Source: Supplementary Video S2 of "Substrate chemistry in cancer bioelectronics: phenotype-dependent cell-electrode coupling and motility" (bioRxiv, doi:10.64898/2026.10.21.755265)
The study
The authors grow three human breast epithelial cell lines on microelectrodes with six surface chemistries, record impedance, and film migration in two of the lines.

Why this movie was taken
It is the migration (scratch) assay for MDA-MB-231, an invasive breast cancer line. The line comes from the caption; it is not printed in the frames. Cells were grown to confluence in coated 96-well plates, then scratched in a line with a p10 tip and washed. Imaging is label-free brightfield at 37 °C, 5% CO2; there are no fluorescent markers. Six stacked panels, top to bottom: Control (uncoated), PLL (poly-L-lysine), Laminin, Fibronectin, PLL + Laminin, PLL + Fibronectin (protein layered over PLL). The paper gives one image every 30 min for 50 h, but the printed clocks run from 0 to 2 d 11 h 46 min, except PLL + Laminin, which ends at 1 d 20 h 46 min. Scale bar 200 µm in each panel. The orange outlines are not explained.

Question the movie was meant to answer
How do MDA-MB-231 cells behave around a scratch over time on each of the six surfaces, and does the surface make a difference?

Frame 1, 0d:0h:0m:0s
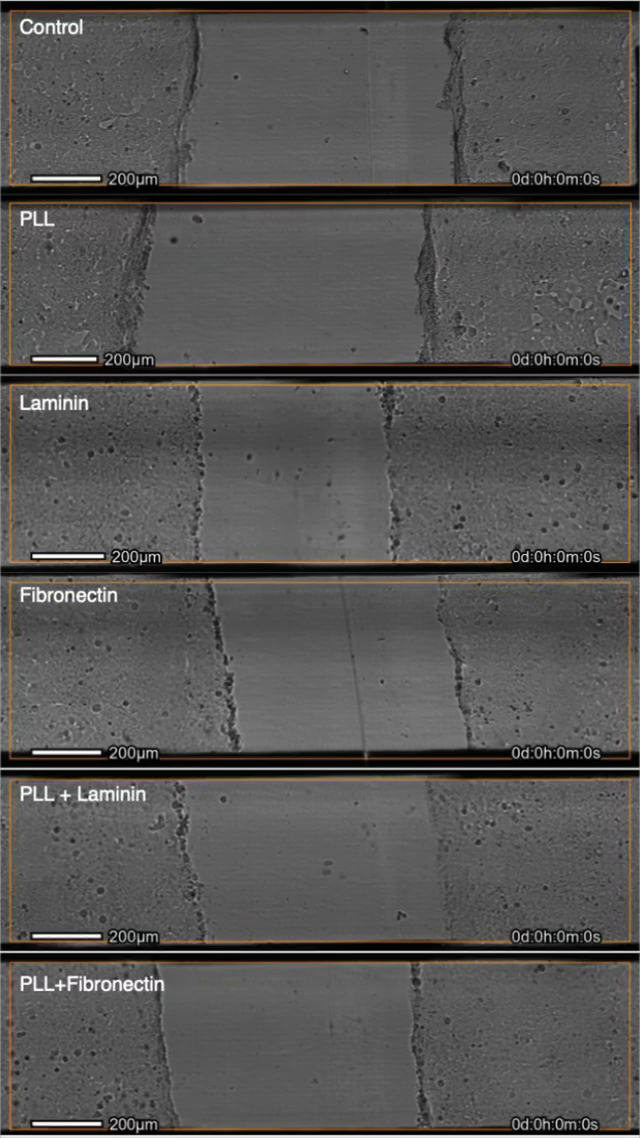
MDA-MB-231 is a mesenchymal-like breast cancer line, known from other work to have little E-cadherin, so its cells usually crawl as loosely connected individuals rather than as a tight sheet. Each cell advances by pushing out an actin-driven protrusion, gripping the surface and pulling its rear forward. Integrins provide specific grip on laminin and fibronectin. Poly-L-lysine instead holds cells by charge, and uncoated plastic depends on proteins adsorbed from serum or secreted by the cells. Scratching gives edge cells free space, and the assay asks whether the surface changes how they enter it. Division can also help fill the gap, and the tip may have scraped away some coating.

At time zero no migration has begun: all six layers are nearly confluent beside an almost bare gap. On Control and PLL, the cut margins form thick, folded bands, as if the layer peeled and rolled back, probably because cells held to each other or their matrix better than to the surface. On the protein-coated surfaces, the margins are mostly thinner and beaded with rounded, probably damaged or detaching cells, suggesting firmer anchorage. The laminin gap starts narrowest, roughly 500 µm against about 650–850 µm elsewhere, so closure time alone would favour laminin.

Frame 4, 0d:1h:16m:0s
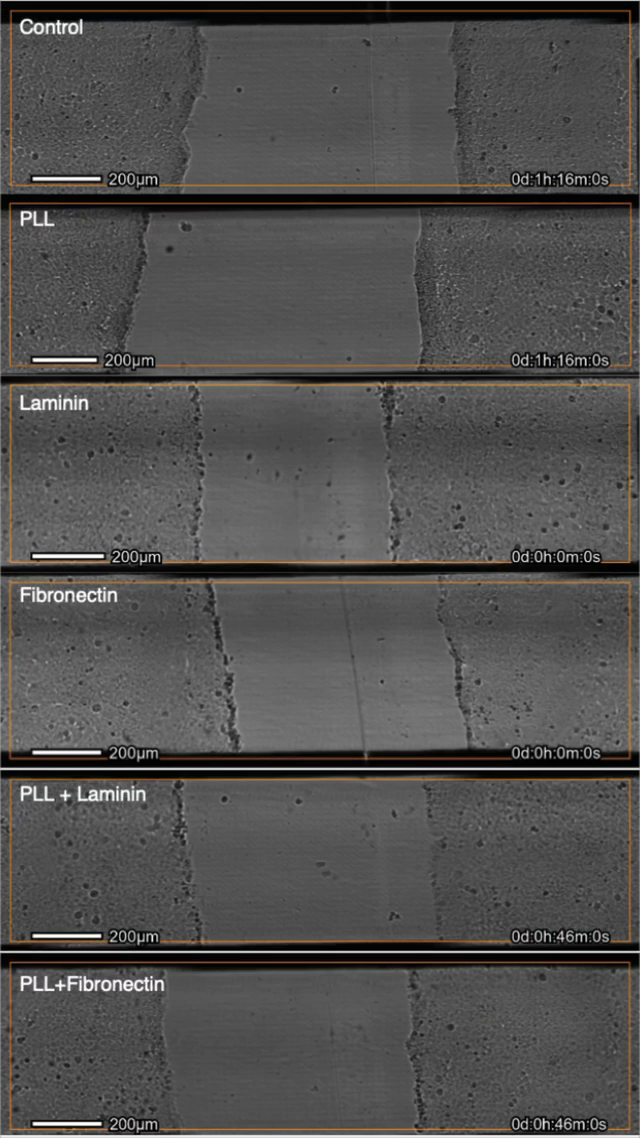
On Control and PLL, the layers recover from the mechanical injury before they close the gap. Within 76 min the thick folded bands are gone and the margins are smoother, with a dense strip of cells behind them, clearest on PLL's far side. The peeled flaps probably settled back and their cells re-spread, using actin to flatten and form new adhesions. Some flap may instead have torn off, but that alone would not explain the dense strips. PLL's patchy layer also looks more even, consistent with cells spreading into small openings. Both gaps stay about as wide, so net migration has barely begun, and any weak anchorage at the cut was not lasting.

On the two combined coatings, at only 46 min, the edges scarcely advance; PLL + Laminin keeps a beaded margin. Laminin and Fibronectin still show time zero, so their unchanged edges say nothing about slower migration.

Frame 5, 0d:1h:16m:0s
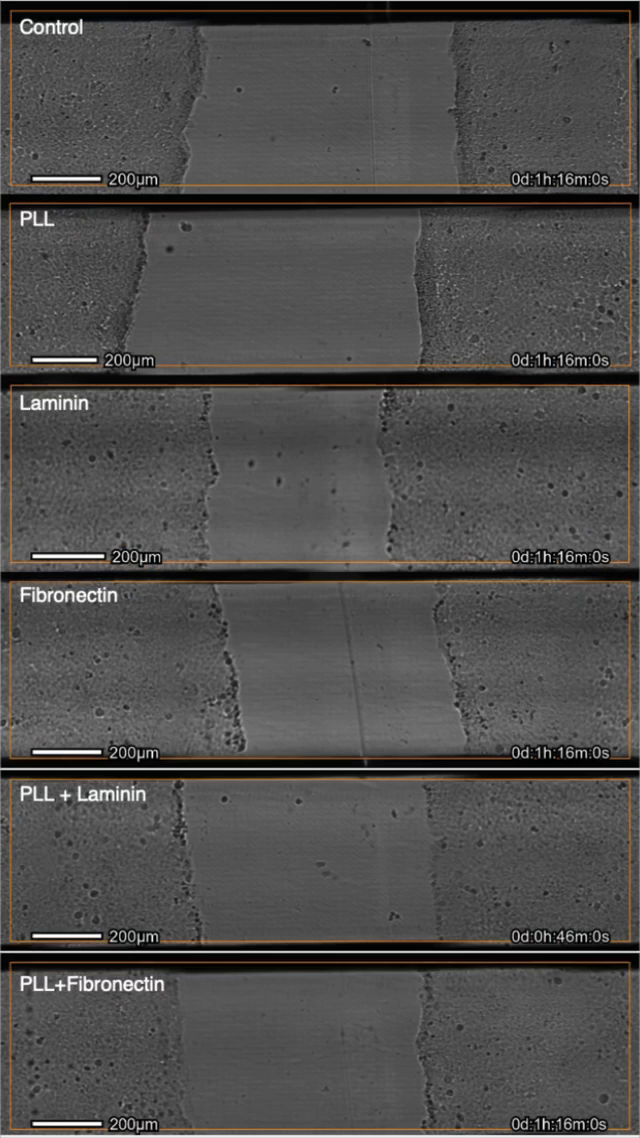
On Laminin and Fibronectin, edge cells have started to enter the gap by 76 min. Measured against debris and a scratch in the plastic, all four margins have advanced by roughly 13–16 µm, about one cell's breadth, with fibronectin's two sides moving alike. A smooth, flat fringe now bulges past the rounded cells in places, and those beads lie on or behind it. Intact cells beneath or behind them are probably spreading forward by actin-driven protrusion, with integrins gripping the coating, while the injured cells are bypassed. One cell's breadth could be spreading alone, so this is not yet sustained migration.

At the same clock time, Control and PLL show little net closure, which hints at an earlier start on the protein coatings, though settling or loss of their peeled flaps could hide a small advance. PLL+Fibronectin's two edges moved the same way together, mostly from field drift, but its gap also narrowed by perhaps 15 µm, so its cells may be starting too. The Control, PLL and PLL + Laminin clocks have not advanced.

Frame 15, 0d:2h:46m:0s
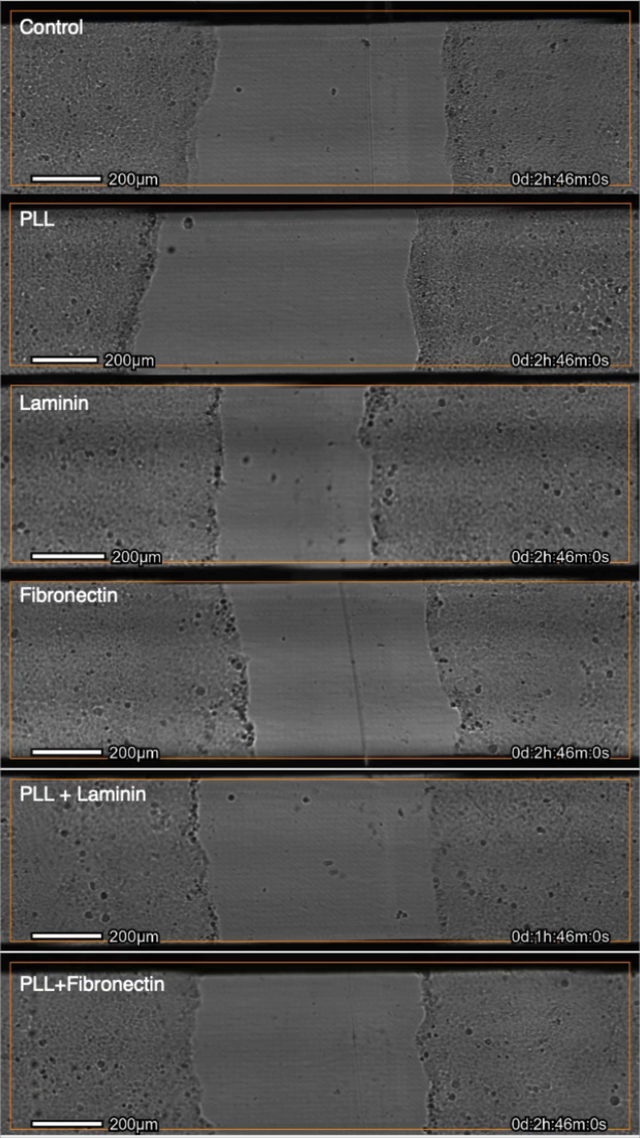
All six layers have now begun entering the gap, including Control and PLL. Measured against fixed debris and the scratch in the plastic, Control, PLL and Fibronectin each lost roughly 45–55 µm of gap width in 90 min and Laminin about 70 µm, or 15–24 µm per hour per margin. The clocks of the two combined coatings advanced less evenly, but both gaps narrowed too, by roughly 35–40 µm. Laminin leads, yet Control and PLL move nearly as fast as Fibronectin, which weakens the hint of a general protein advantage: they apparently started later, after their flaps re-spread.

The fronts stay continuous, with almost no cells detached ahead, so neighbours are still advancing together; crowding behind probably adds to edge-cell crawling. Ninety minutes is too short for division to contribute much. On Control and PLL, a thin, flat fringe now precedes the dense strip, consistent with compacted cells spreading forward.

On Laminin and Fibronectin, many rounded cells remain near the advancing margin, so some are probably carried on or with it, rather than simply bypassed as I suggested.

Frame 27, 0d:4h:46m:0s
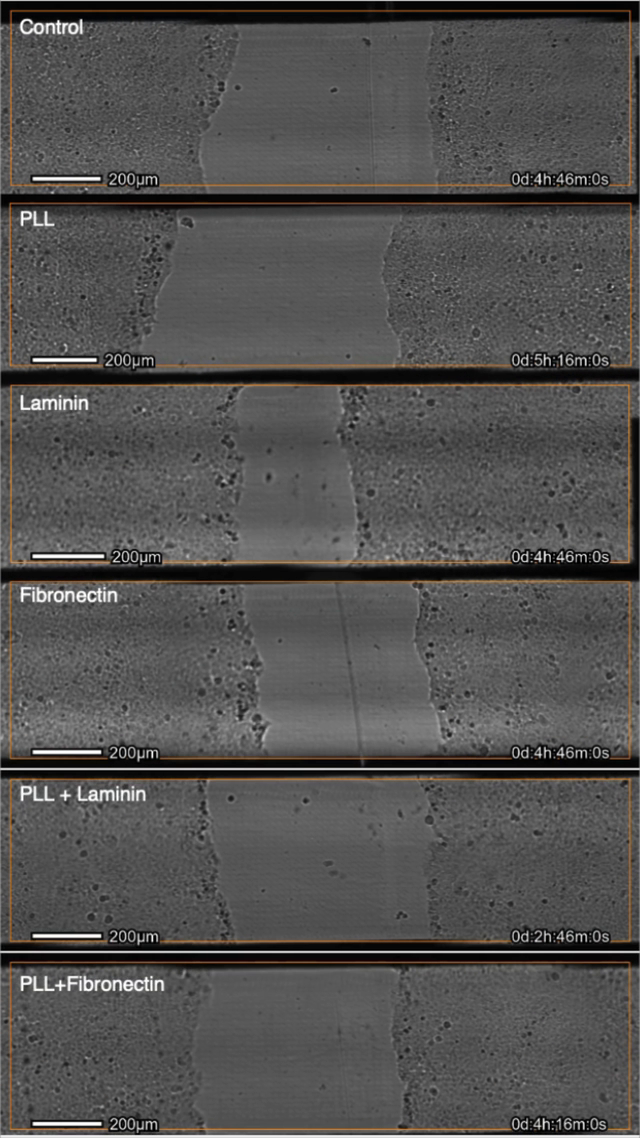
All six layers are now migrating steadily. Over about two hours, gap width fell by roughly 60–90 µm on Control and Fibronectin and 105 µm on Laminin; PLL lost 100–125 µm over 2.5 h. This is about 15–26 µm per hour per margin, similar to the last interval. The combined coatings, on shorter clocks, fall in the same range. Cells on PLL and uncoated plastic keep pace, probably because serum or secreted matrix now gives their integrins something to grip. Laminin's narrow gap reflects its head start more than a clear speed advantage.

The compacted strips on Control and PLL have loosened into a more even layer, suggesting crowded cells are spreading into space opened by the leaders. On PLL, Laminin and Fibronectin, flat cells now extend beyond many rounded ones, supporting the bypassing idea again, although some beads still travel with the edge. No obvious single cells break away, so even this weakly cohesive line still fills space as a crowded front.

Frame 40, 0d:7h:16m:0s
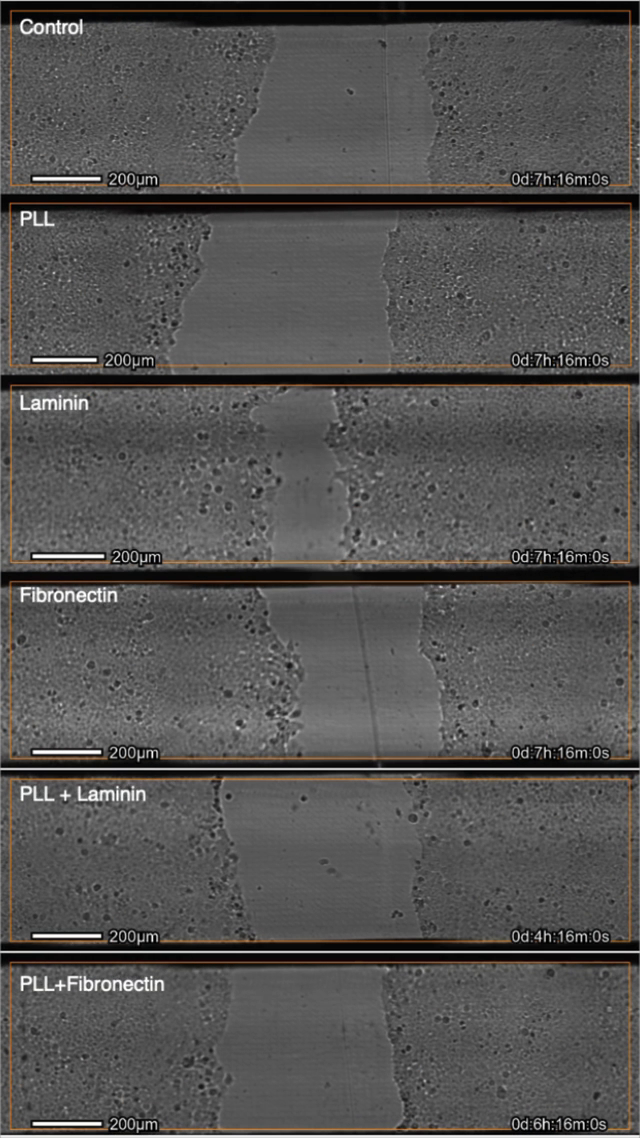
Closure continues at a similar pace on most surfaces, so these cells are still migrating steadily as a crowded front. Over 2.5 h, gap width fell by roughly 100 µm on Control and Laminin and 80 µm on Fibronectin. PLL and PLL+Fibronectin each lost about 90 µm in 2 h, and PLL + Laminin nearly 100 µm in 1.5 h. That is about 15–23 µm per hour per margin, except about 30 on PLL + Laminin, whose clock is younger. Fibronectin matches neither laminin surface and does not beat uncoated plastic, so there is no general gain from protein. Fibronectin's two margins differ by almost as much as the surfaces do, the far side moving less, so local conditions matter.

The fronts are becoming less even. On Laminin, a lobe of cells pushes out from the far margin and persists, probably where a few neighbours protrude more strongly or grip better. Rounded cells now lie in a broader zone behind several margins, consistent with flat cells outpacing them. Some could be rounding to divide, but no daughter pairs are clear. Still, no cells have clearly broken away.

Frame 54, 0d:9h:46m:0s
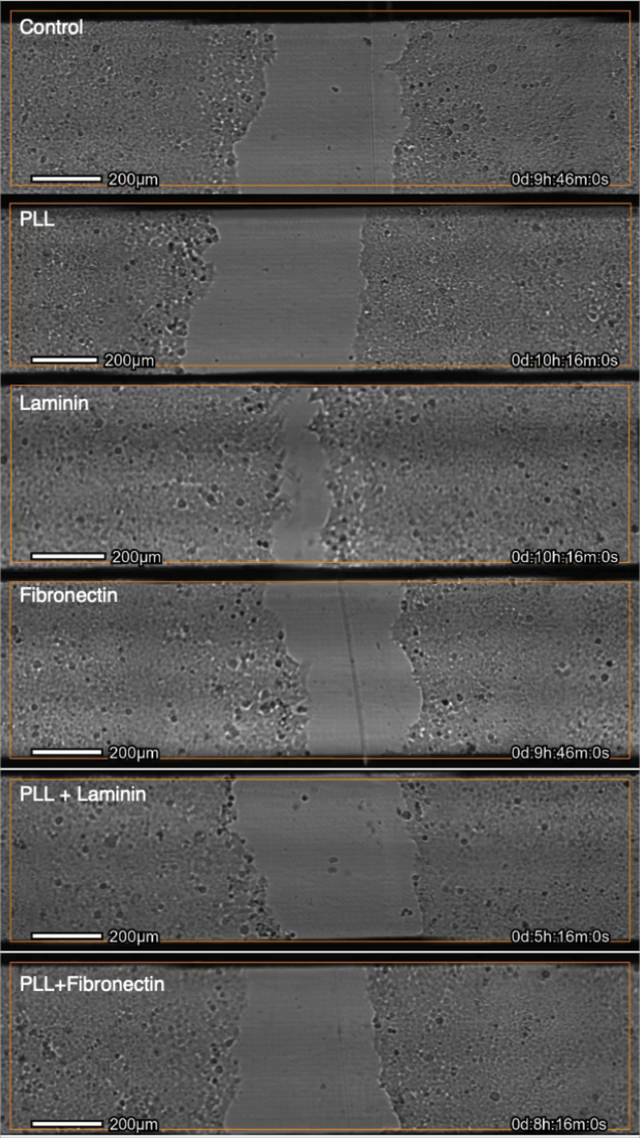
The fronts keep closing in as crowded sheets, but their edges are roughening as some cells take the lead. On Laminin and Fibronectin, pointed, stretched cells now reach ahead of their neighbours, probably by strong actin-driven protrusion with integrin grip. Control's far margin also throws out a spur. On Laminin, the persistent far lobe and an advancing near margin leave only about 50 µm between them at the narrowest point, still unbridged. All leaders seem attached to the crowd behind, so this is not yet single-cell escape.

The speeds do not favour protein in general. Control lost about 95 µm of gap width in 2.5 h and PLL about 115 µm in 3 h. Laminin lost about 90 µm in 3 h, and Fibronectin and PLL+Fibronectin about 80 µm each, in 2.5 h and 2 h. That is 15–20 µm per hour per margin throughout. Fibronectin's far margin again lags, pointing to local differences. PLL + Laminin appears fastest, losing about 65 µm in one hour, but its uneven clock makes that rate uncertain.

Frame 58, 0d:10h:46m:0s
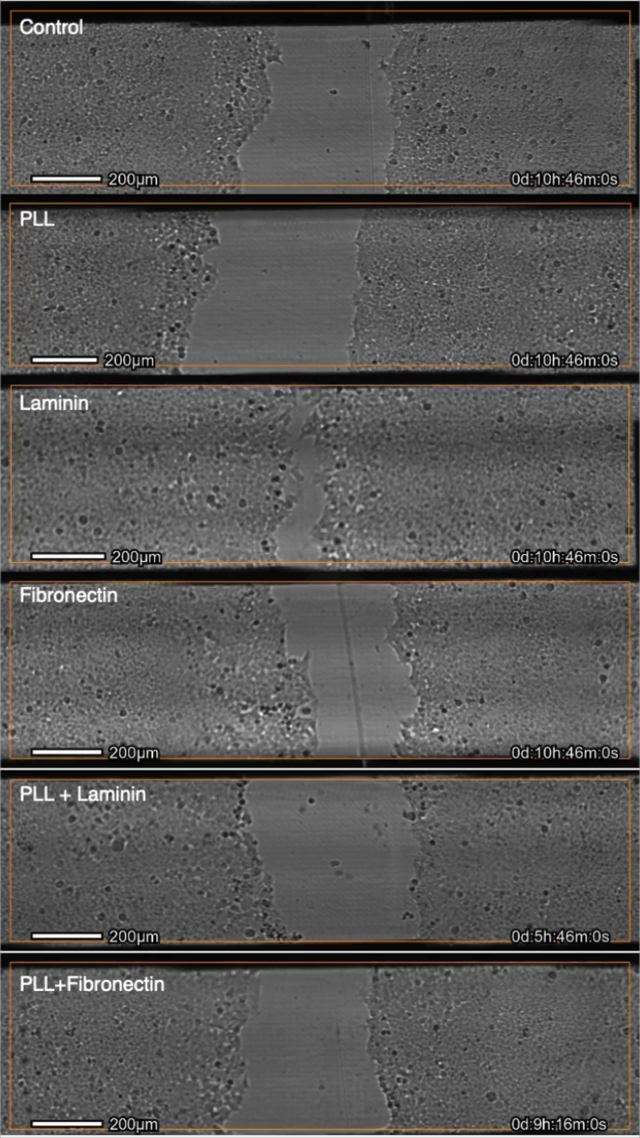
The cells keep filling the gap as continuous, ragged fronts, and no pair of margins has met. Laminin is closest: its cells advanced from both sides in 30 min, leaving roughly 30–45 µm at the narrowest point, about two cell widths, though the gap stays wider above and below.

Fibronectin's far margin, which had lagged, moved about 15 µm in an hour, close to the near margin's 20 µm, so its slowness was probably not a fixed effect of the coating. That front has changed from smooth to scalloped, with small flat lobes and points ahead of many rounded cells. Individual edge cells are probably extending separate actin-driven protrusions while neighbours still hold or crowd them.

Control lost about 40 µm of gap width and PLL+Fibronectin about 35 µm, each in one hour. PLL and PLL + Laminin, with only 30 min of new time, also narrowed, but too little to rank. No cell has clearly broken free.

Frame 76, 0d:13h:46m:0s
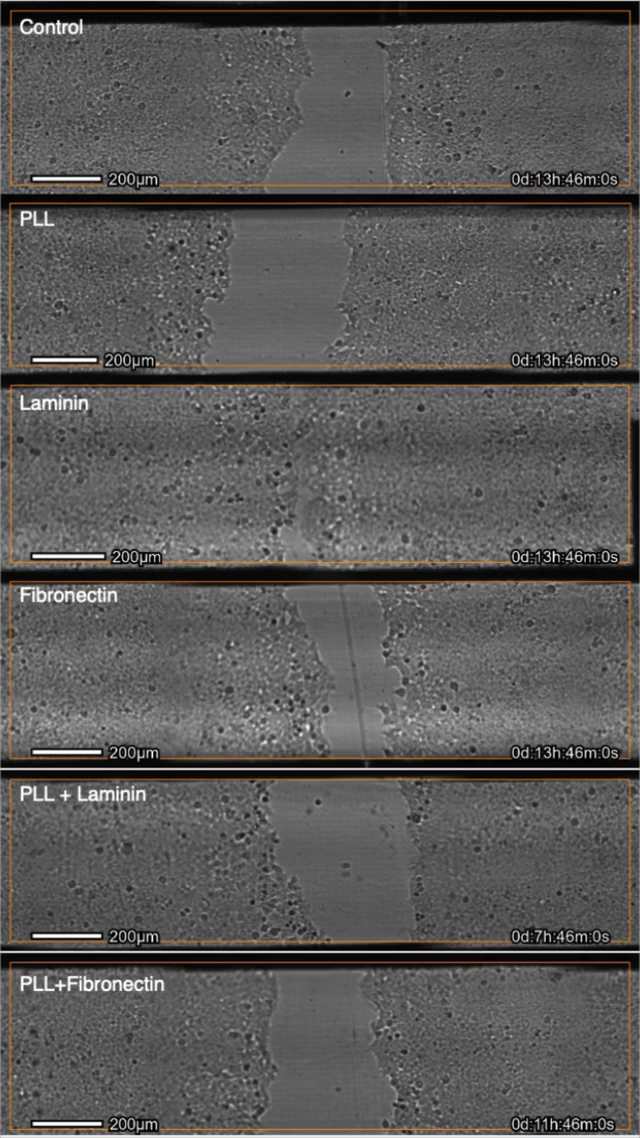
The laminin cells now meet across most of the gap, the first fronts in this movie to touch. Contact spreads from the narrow upper part over about 1–2 h, leaving a small pocket low in the field and a faint, flat strip above it. The cells meet without piling into a ridge, and rounded ones still line the seam. Contact probably quiets their protrusions, as in other cell types, while neighbours spread into the last openings. This first closure mainly reflects laminin's narrower starting gap.

Elsewhere the fronts stay crowded and ragged. In 3 h, gap width fell by roughly 110 µm on Control and 90 µm on both PLL and Fibronectin. PLL+Fibronectin lost about 50 µm in 2.5 h, and PLL + Laminin about 65 µm in 2 h. That is roughly 10–18 µm per hour per margin, slightly below earlier rates, perhaps as crowding behind the edges eases. Uncoated plastic is now the quickest and PLL+Fibronectin the slowest, so bound protein is not needed for this pace. Fibronectin's far front fully keeps pace, supporting local variation as the cause of its earlier lag.

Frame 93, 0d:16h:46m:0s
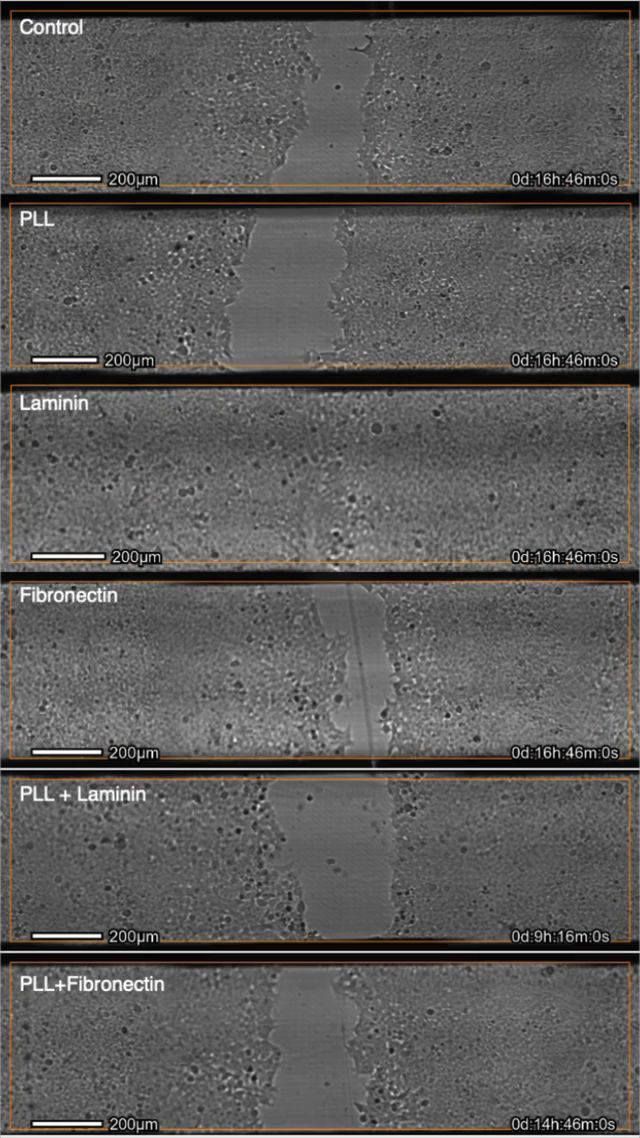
The laminin layer has now all but closed. Its last opening narrows over about 2.5 h and by 16 h 46 min is only a faint pale seam in a continuous layer, marked by rounded cells. The neighbours probably filled it by crawling and spreading. Division could contribute by now, but no clear daughter pairs appear.

On Fibronectin, a far-edge cell curls a hooked protrusion around a notch of bare surface, which neighbours then fill, so small bays close by bridging as well as by straight advance.

In 3 h, gap width fell by roughly 70 µm on Control, 85 µm on PLL+Fibronectin, 75 µm on PLL and 60 µm on Fibronectin, whose far margin lags again. PLL + Laminin lost about 55 µm in 1.5 h, but its clock is younger, and other surfaces moved comparably at that age. That is 10–14 µm per hour per margin on the older wells, so all of them are slowing, PLL no more than the rest. PLL+Fibronectin has gone from slowest to fastest of these, so the ranking keeps shifting and no benefit of bound protein is evident.

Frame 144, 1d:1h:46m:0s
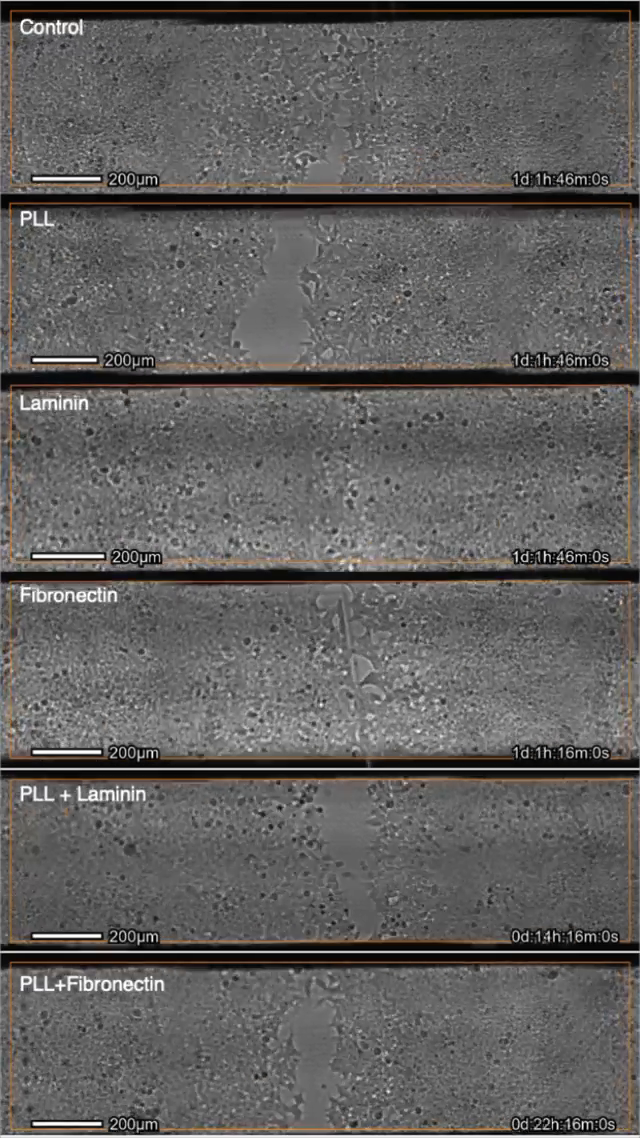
The Control and Fibronectin cells have now bridged most of their gaps, Fibronectin by about 22–23 h and Control by about 24–25 h, but as a loosened mesh rather than a solid front. Stretched, curved cells reach across separately and enclose small bare patches, while a larger pocket stays open low on Control. Thinning crowds probably give each cell more room for its own actin-driven protrusions, fitting this weakly cohesive line, which lacks classical cadherins [PMC2656544]. Fibronectin's last holes lie along the plastic scratch, which may hinder spreading.

PLL and PLL+Fibronectin remain open, mainly because more was left to cross. Gap width fell by roughly 140 µm in 9 h on PLL and 120 µm in 7.5 h on PLL+Fibronectin, about 8 µm per hour per margin, slower than before. Yet over the first 5.5 h PLL lost about 100 µm and Control about 110 µm, and Control simply had a narrower gap, about 160 µm against 270. PLL began with the widest gap, so its cells have covered about as much ground as Control's.

PLL + Laminin stands out, losing about 190 µm in 5 h of its own, younger clock, near 19 µm per hour per margin. Poly-L-lysine alone therefore does not slow these cells, and laminin may help. Laminin remains closed.

